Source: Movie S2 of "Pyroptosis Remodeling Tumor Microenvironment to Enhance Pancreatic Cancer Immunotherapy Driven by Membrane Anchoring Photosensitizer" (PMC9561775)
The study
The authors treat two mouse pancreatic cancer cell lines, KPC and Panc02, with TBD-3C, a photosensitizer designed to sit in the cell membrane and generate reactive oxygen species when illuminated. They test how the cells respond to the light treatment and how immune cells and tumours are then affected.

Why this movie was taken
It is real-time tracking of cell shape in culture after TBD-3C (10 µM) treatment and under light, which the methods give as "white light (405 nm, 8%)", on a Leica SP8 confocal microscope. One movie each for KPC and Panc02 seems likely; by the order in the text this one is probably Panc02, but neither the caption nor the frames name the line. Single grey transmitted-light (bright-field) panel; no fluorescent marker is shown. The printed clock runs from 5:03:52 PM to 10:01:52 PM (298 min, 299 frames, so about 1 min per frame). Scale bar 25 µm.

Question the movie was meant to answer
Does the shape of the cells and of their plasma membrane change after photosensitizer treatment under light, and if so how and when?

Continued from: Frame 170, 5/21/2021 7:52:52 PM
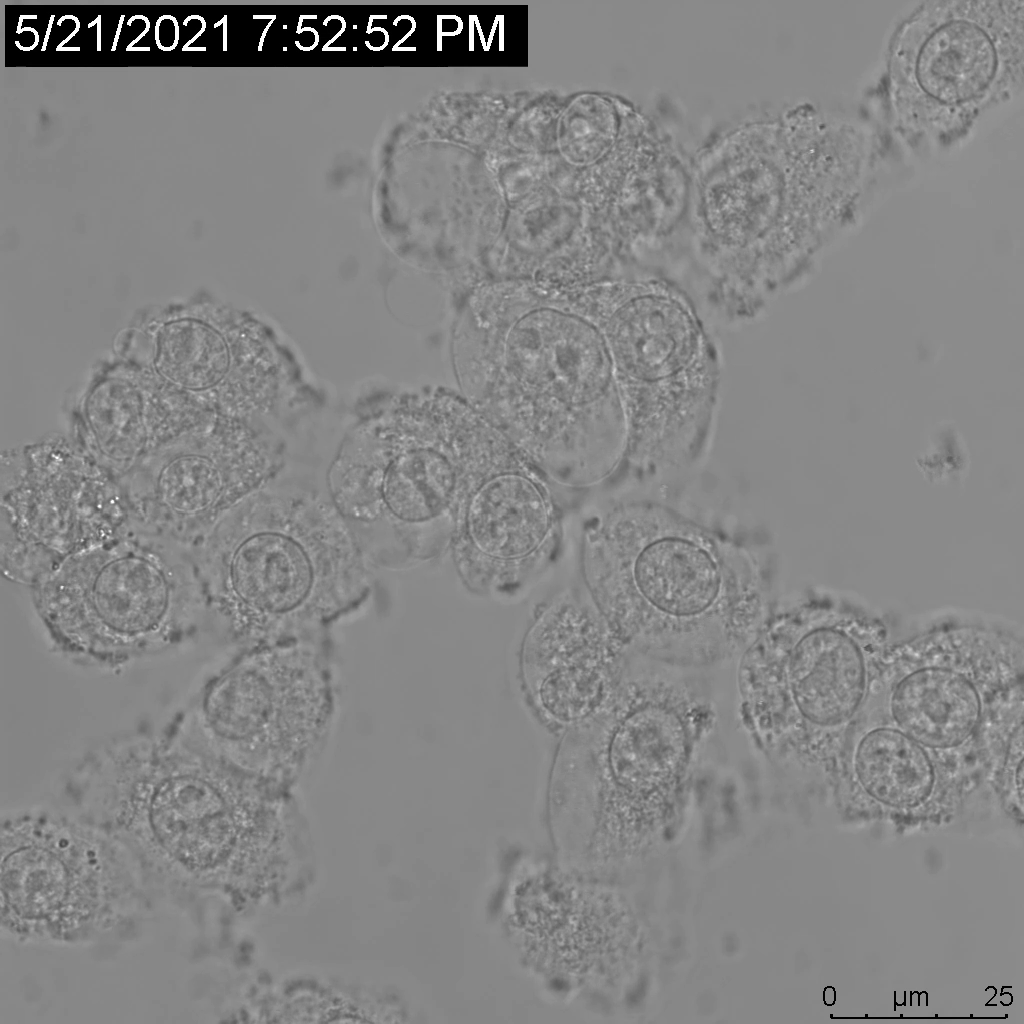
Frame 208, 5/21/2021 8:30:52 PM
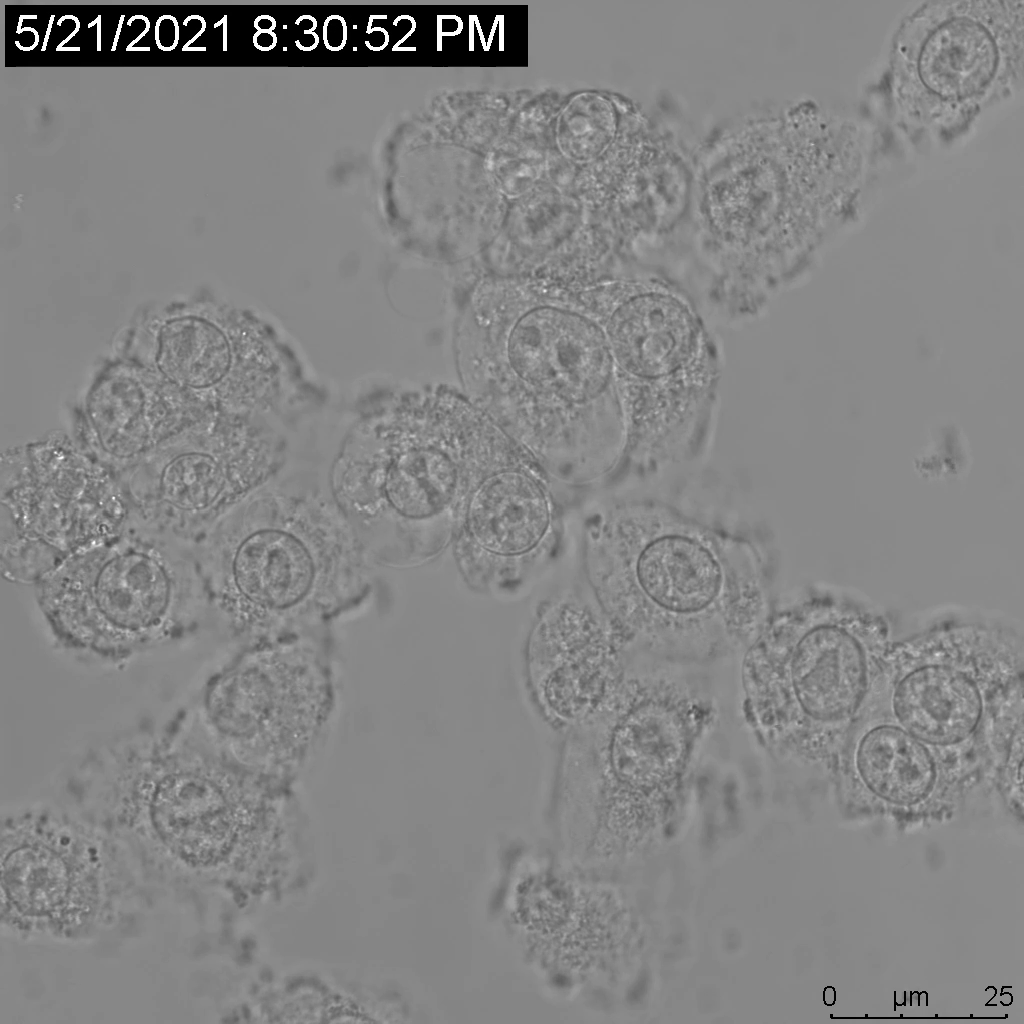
The cells remain at a near standstill for another 38 minutes: neighbours keep their positions, no edge spreads, and no bleb is visibly reabsorbed. Such persistent arrest suits cells that can no longer power actomyosin or regulate volume, although metabolism is not measured.

The lower-centre cell's clear bulge sits about 1 µm closer to its nucleus, continuing the earlier inward trend, and the small cell above it also has a slightly narrower outline. Slow fluid loss could explain both, but drifting focus through domed surfaces remains an equal alternative.

The upper group's large clear body loses much of its distinct inner rim. Its neighbouring nuclei do not shift into the space, so I read this as defocus rather than collapse. The bleb beside the central cell instead shows a sharper, still-curved rim, suggesting that membrane still bounds it.

Well-focused nuclei keep their size, smooth rims and internal clumps, so late apoptotic fragmentation remains unsupported, and lytic rupture is still not directly visible.

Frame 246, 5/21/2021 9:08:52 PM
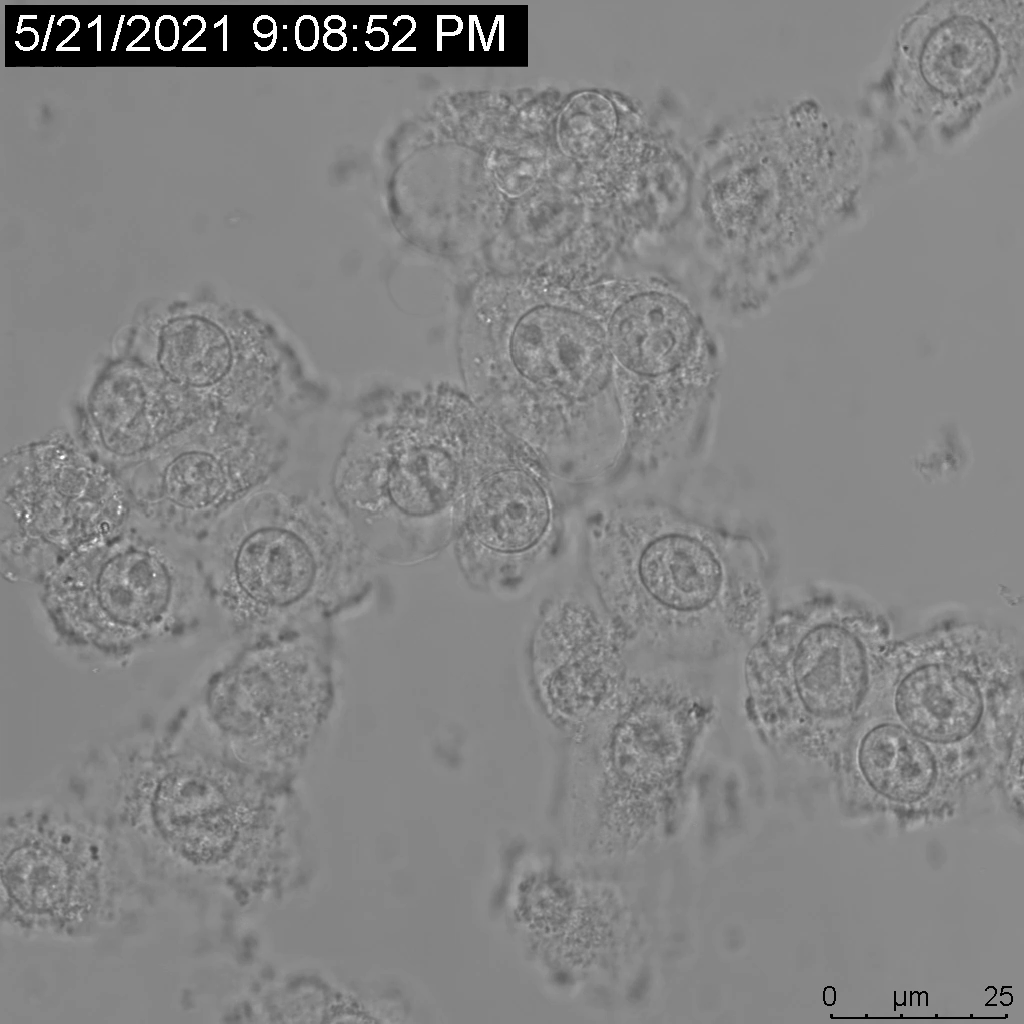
The cells remain physically arrested for another 38 minutes: neighbours stay in place, edges neither spread nor ruffle, and no bleb is pulled back. With actomyosin and volume control probably failed, the swollen shapes look close to a passive balance in which little net water moves.

The upper group's large clear body again shows a thin, curved rim at about its former size, supporting my reading that it had lost focus rather than collapsed. The faint bleb below that group and the one beside the central cell also keep their rims, so some membrane still forms closed boundaries, although these rims cannot show whether it is leak-tight. The small cell above the lower-centre cell does not narrow further, and the latter's bulge margin, now a blurred band, moves only about 0.3 µm closer to its nucleus. That is a third of the earlier step and within what defocus could cause, which weakens the case for steady fluid loss.

Nuclei keep their size, smooth envelopes and internal clumps. The cells therefore still resemble swollen, lytic-type injury more than late apoptosis, but no rupture is visible.

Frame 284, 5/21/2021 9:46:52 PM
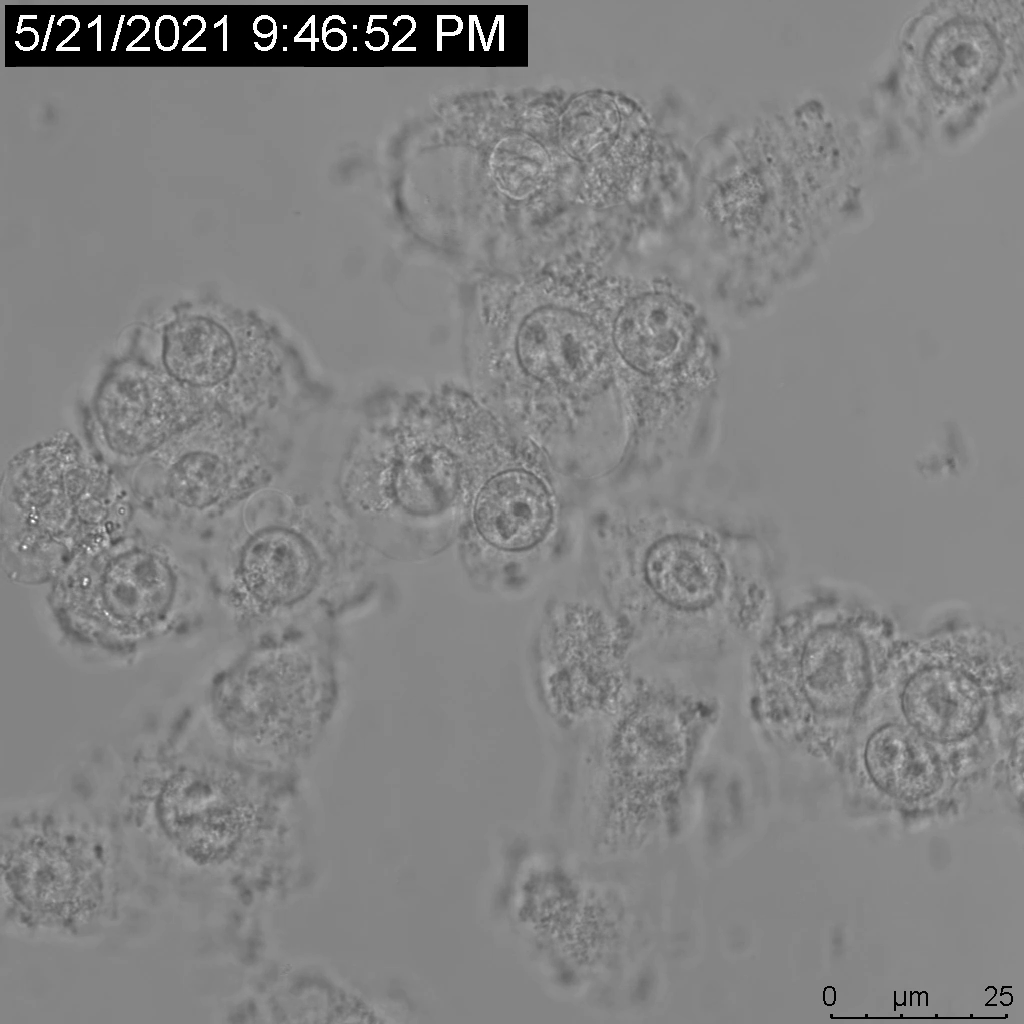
The cells remain inert for a final long stretch: over 38 minutes neighbours hold their places, no edge spreads or ruffles, and no bleb is pulled back. That is what I would expect of cells whose cortex and volume control have failed and whose swelling has nearly run its course, though neither metabolism nor permeability is measured.

The bleb beneath the central cell and the round lobe on the cell to its left still have thin, closed rims, so some membrane remains continuous enough to bound fluid hours after it lifted from the cortex. The upper group's clear body keeps its outer arc while its inner rim fades and a neighbouring nucleus sharpens, so this is focus again rather than collapse.

The tall granular cell at the far left now shows several rounded compartments, perhaps vacuoles or blebs. They could be newly revealed rather than new, and do not establish apoptotic fragmentation there. Other nuclei stay whole, with no clear swelling. Lytic-type injury remains the better fit, but rupture is still not seen.

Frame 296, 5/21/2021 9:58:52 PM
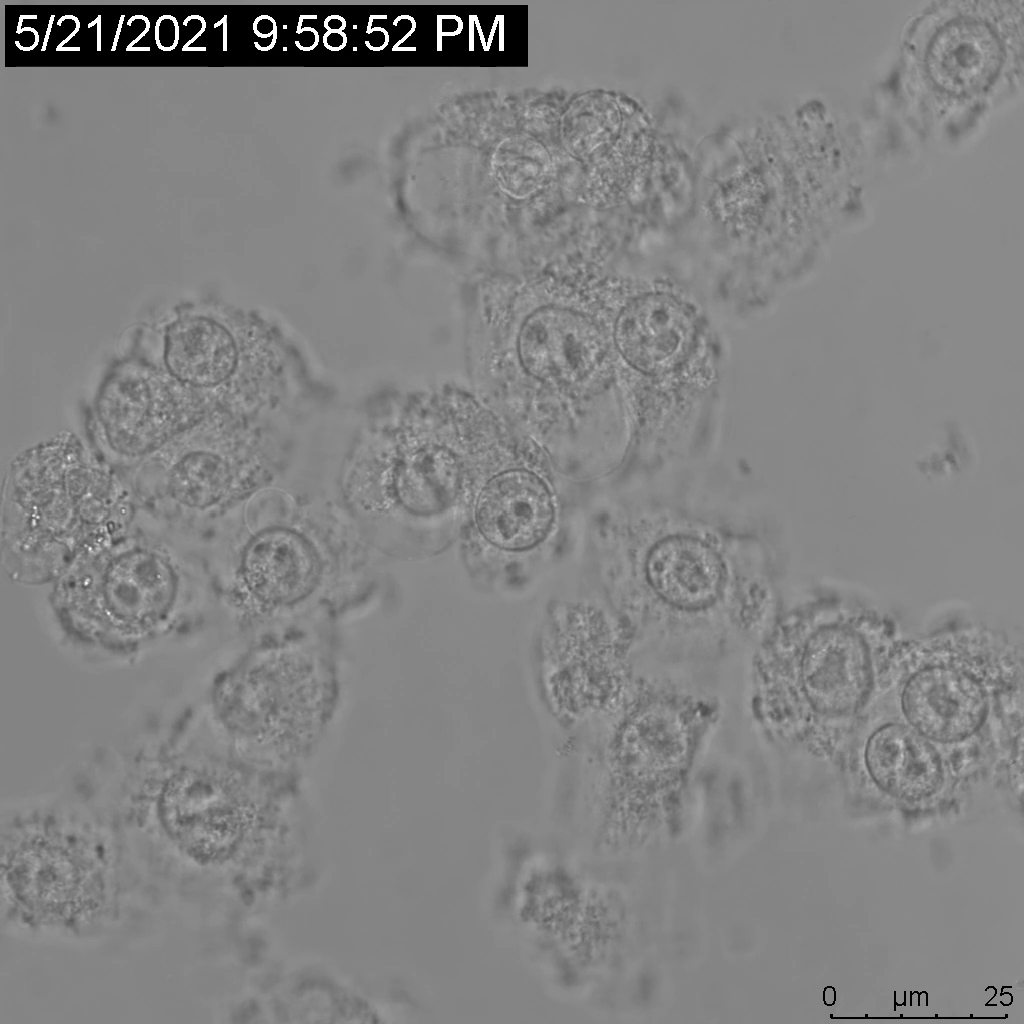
The cells show no confirmable change in these 12 minutes. Neighbours, bleb rims, nuclei and the upper group's clear body hold their size and shape, and the slight shared shift is stage drift. Most of the shape change therefore came in roughly the first 50 minutes, followed by hours of near-arrest, as expected if the cells can no longer power their cortex or regulate volume.

The far-left cell keeps its rounded compartments, so they are stable structures rather than active blebbing, though their origin is still unclear. Closed rims need not mean living, sealed cells: a membrane with many small pores can keep its outline while ions and even proteins equilibrate, which would also explain why swelling stalled without visible bursting.

Early swelling, persistent blebs and whole nuclei favour lytic-type injury over classical apoptosis. Shape alone cannot separate pyroptosis from other necrosis, or, without an untreated illuminated control, show that TBD-3C caused it.

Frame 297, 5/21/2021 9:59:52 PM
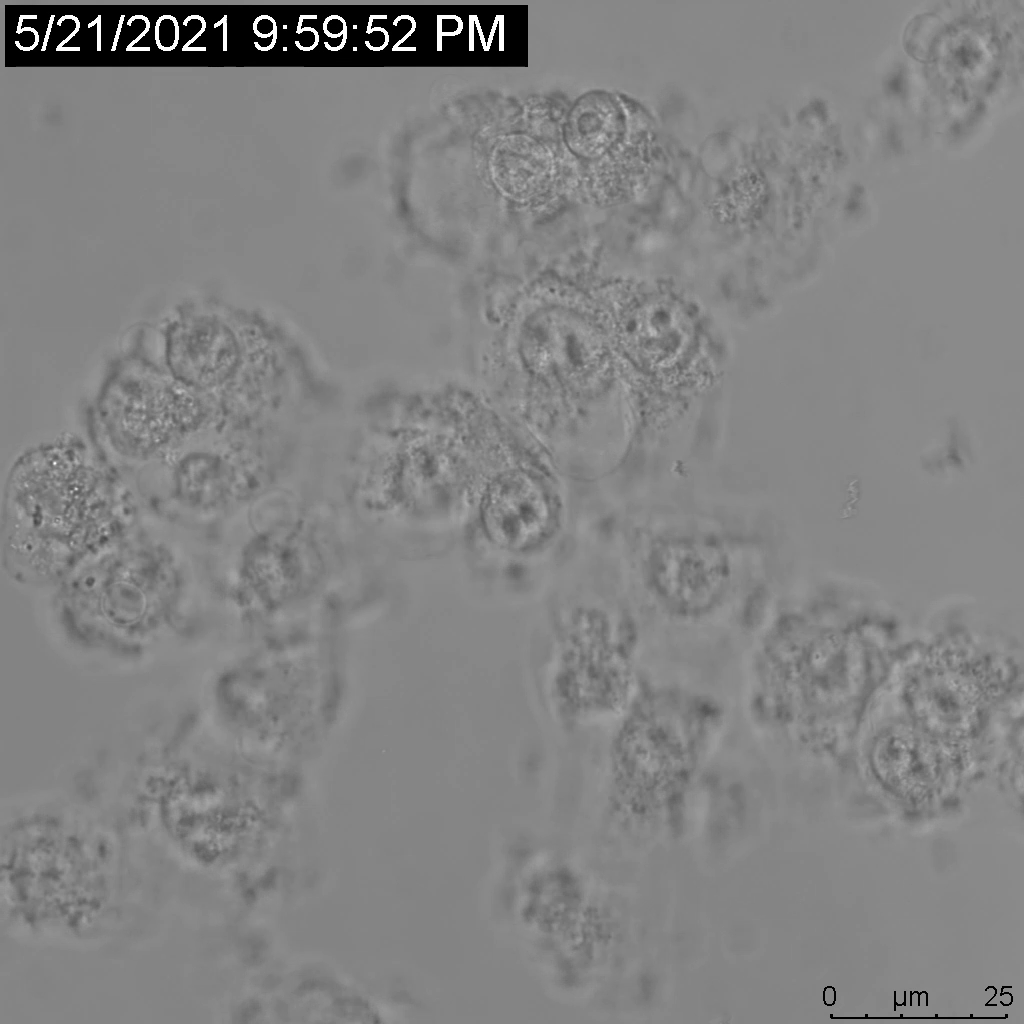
The cells show no real change of state in this minute. Positions, contacts and overall outlines hold, while nuclear rims across most of the sheet blur together, which is a focus shift and not the breakdown of nuclear envelopes.

The new plane adds detail about the injured membranes. A thin-rimmed round body about 5 µm across appears beside the uppermost right-hand cell, and another, about 6 µm, overlies the nucleus of the lowest left-cluster cell. Both could be blebs seen at a different height, or vacuoles. Because they appear just as focus changes, they are probably older structures rather than fresh blebbing. A smooth curved border also emerges around the lower right-hand cell, so membrane there still forms a continuous boundary.

The granule-free lower pole of the left cell in the central upper pair keeps its curved margin, so that cell is still distended. The far-left cell's compartments give way to dense granules inside an unchanged outline, so they lie at a different height and have not visibly burst. Persistent swelling without collapse still suggests passive, lytic-type injury.

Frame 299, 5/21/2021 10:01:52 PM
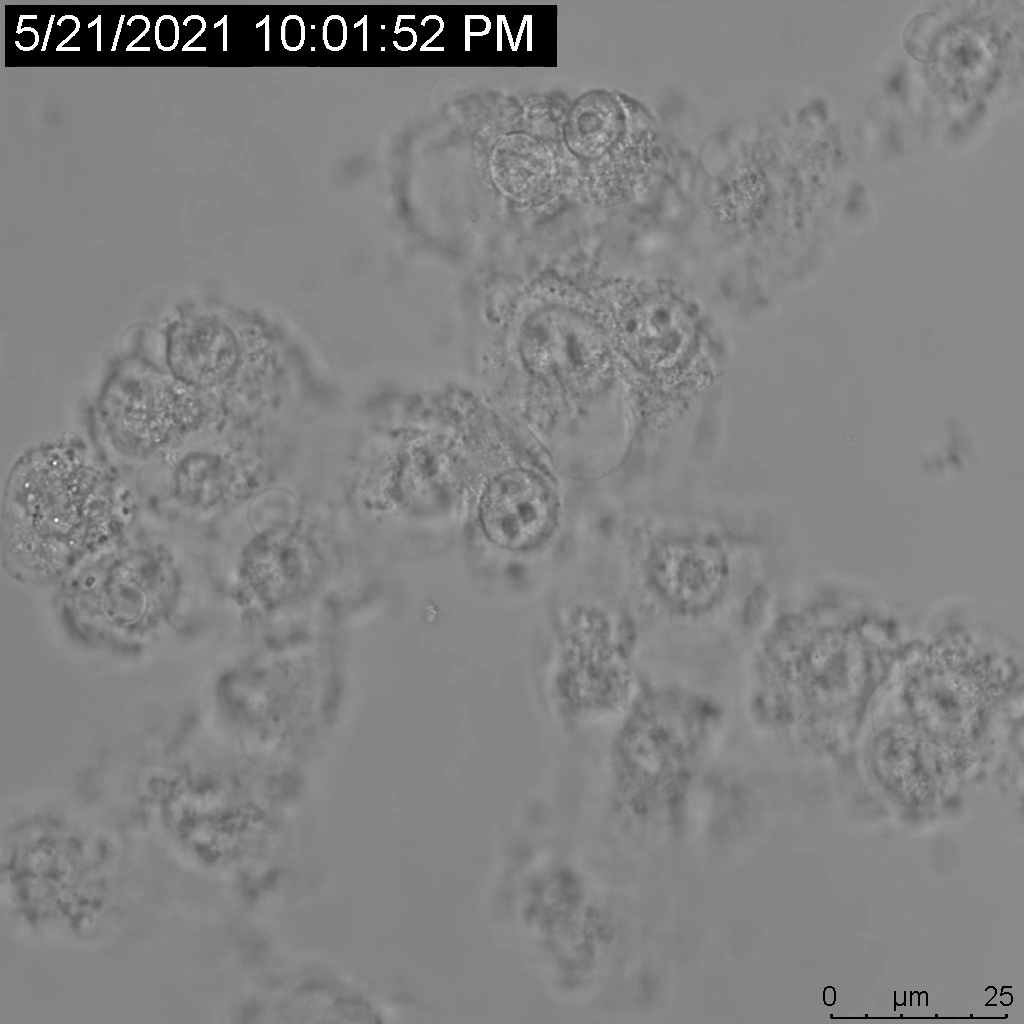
The cells end the recording swollen and physically arrested: over these two minutes no outline expands or collapses, and no bleb is pulled back. The clear lower pole of the left cell in the central upper pair holds its curve, and the two thin-rimmed bodies noted a moment ago persist, so they are stable structures rather than fleeting focus artefacts. One central nucleus shows a sharper envelope and nucleoli while the lower right-hand one blurs, which is focus.

In the far-left cell, most granules hold their places inside an unchanged outline. A few bright points newly stand out, and nuclei elsewhere change focus at the same time, so this is a slightly different plane rather than granules moving. Organelles with no visible transport fit a cell that is no longer active, although two minutes is a short test.

Across the movie, early swelling and blebbing gave way to hours of arrest with nuclei largely whole. Failed volume control and a lytic-type injury fit best, but membrane permeability, the death pathway and the role of TBD-3C remain untested here.

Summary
An adherent cell keeps its shape by balancing membrane, contractile actin cortex, adhesions and ion pumping. At 5:03 PM these cells were flat, with tense concave edges. By about 5:07 one taut edge and one flat flap had begun to bow outward, by 5:17 most cells were rounding, and by 5:26 most were thick ovals with a few thin-rimmed, nearly granule-free blebs. This fits water entry through a leaky membrane plus a weakened cortex, though neither was measured.

Between 5:27 and 5:53 the responses diverged. The lower-centre cell pushed out a broad clear bulge, and a clear body about 15 µm wide rounded up in the upper group (5:37–5:43). From about 5:42 the small central cell and the middle cell of the left cluster lost volume, the latter as a swelling neighbour bowed into it. Blebs did not retract. From about 6 PM the cells were nearly inert until 10:01. The clear body widened to roughly 18 µm by 7:14 and some margins drew in slightly by 8:30, although focus could explain part of both. Nuclei stayed whole. Cells have probably lost motor activity and volume control. Swelling with whole nuclei favours lytic-type injury over classical apoptosis, but I saw no rupture.

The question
Yes, shape changes, and the movie shows this clearly. Comparing 5:03 with 5:26, flat cells become rounded and bulging. The plasma membrane forms smooth, clear blebs: two can be followed from about 5:07, others from about 5:17, and all are convincing by 5:25–5:27 and stable at 5:56–5:58. Shape then largely freezes; some rims remain closed at 8:30 and 9:46.

The cause is answered only partly. There is no untreated or light-only control, the timing of drug and light is not marked, and 405 nm light alone can injure cells. The paper's other movie is not such a control either: its cells swell too, and push out larger clear balloons, some about 25 µm wide within half an hour. Drifting focus makes volume and late membrane loss uncertain. Pyroptosis cannot be separated from other necrosis, and the cell line is unnamed.

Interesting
1. Organelles stay near the nucleus while bulges remain clear (lower-centre cell and the left cell of the central upper pair, 5:57). A residual cytoskeletal mesh may hold them back. The separation is clear; the mechanism is a guess. Image F-actin, vimentin and mitochondria, with and without actin disruption.

2. Thin rims last for hours: the bleb beneath the upper group starts as a bowed edge at 5:07, is about 10 µm across by 5:26 and is still faintly present at 9:46. Ordinary blebs are pulled back within one to two minutes (PMC4632591), so persistence suggests failed cortical repair or membrane stiffened by oxidation; moderately sure. It need not mean living cells: macrophages kept from rupturing during pyroptosis stay ballooned although no longer viable (PMC9754625). Test with a membrane dye, propidium iodide, dextrans of graded size and LDH release.

3. Nuclei look smooth with bright nucleoli at 5:57, but clumped and dark-rimmed at 8:30, at similar size. Ion influx could condense chromatin, but focus reverses bright-field contrast, so confidence is low. Test with H2B-GFP z-stacks alongside ion and caspase reporters.

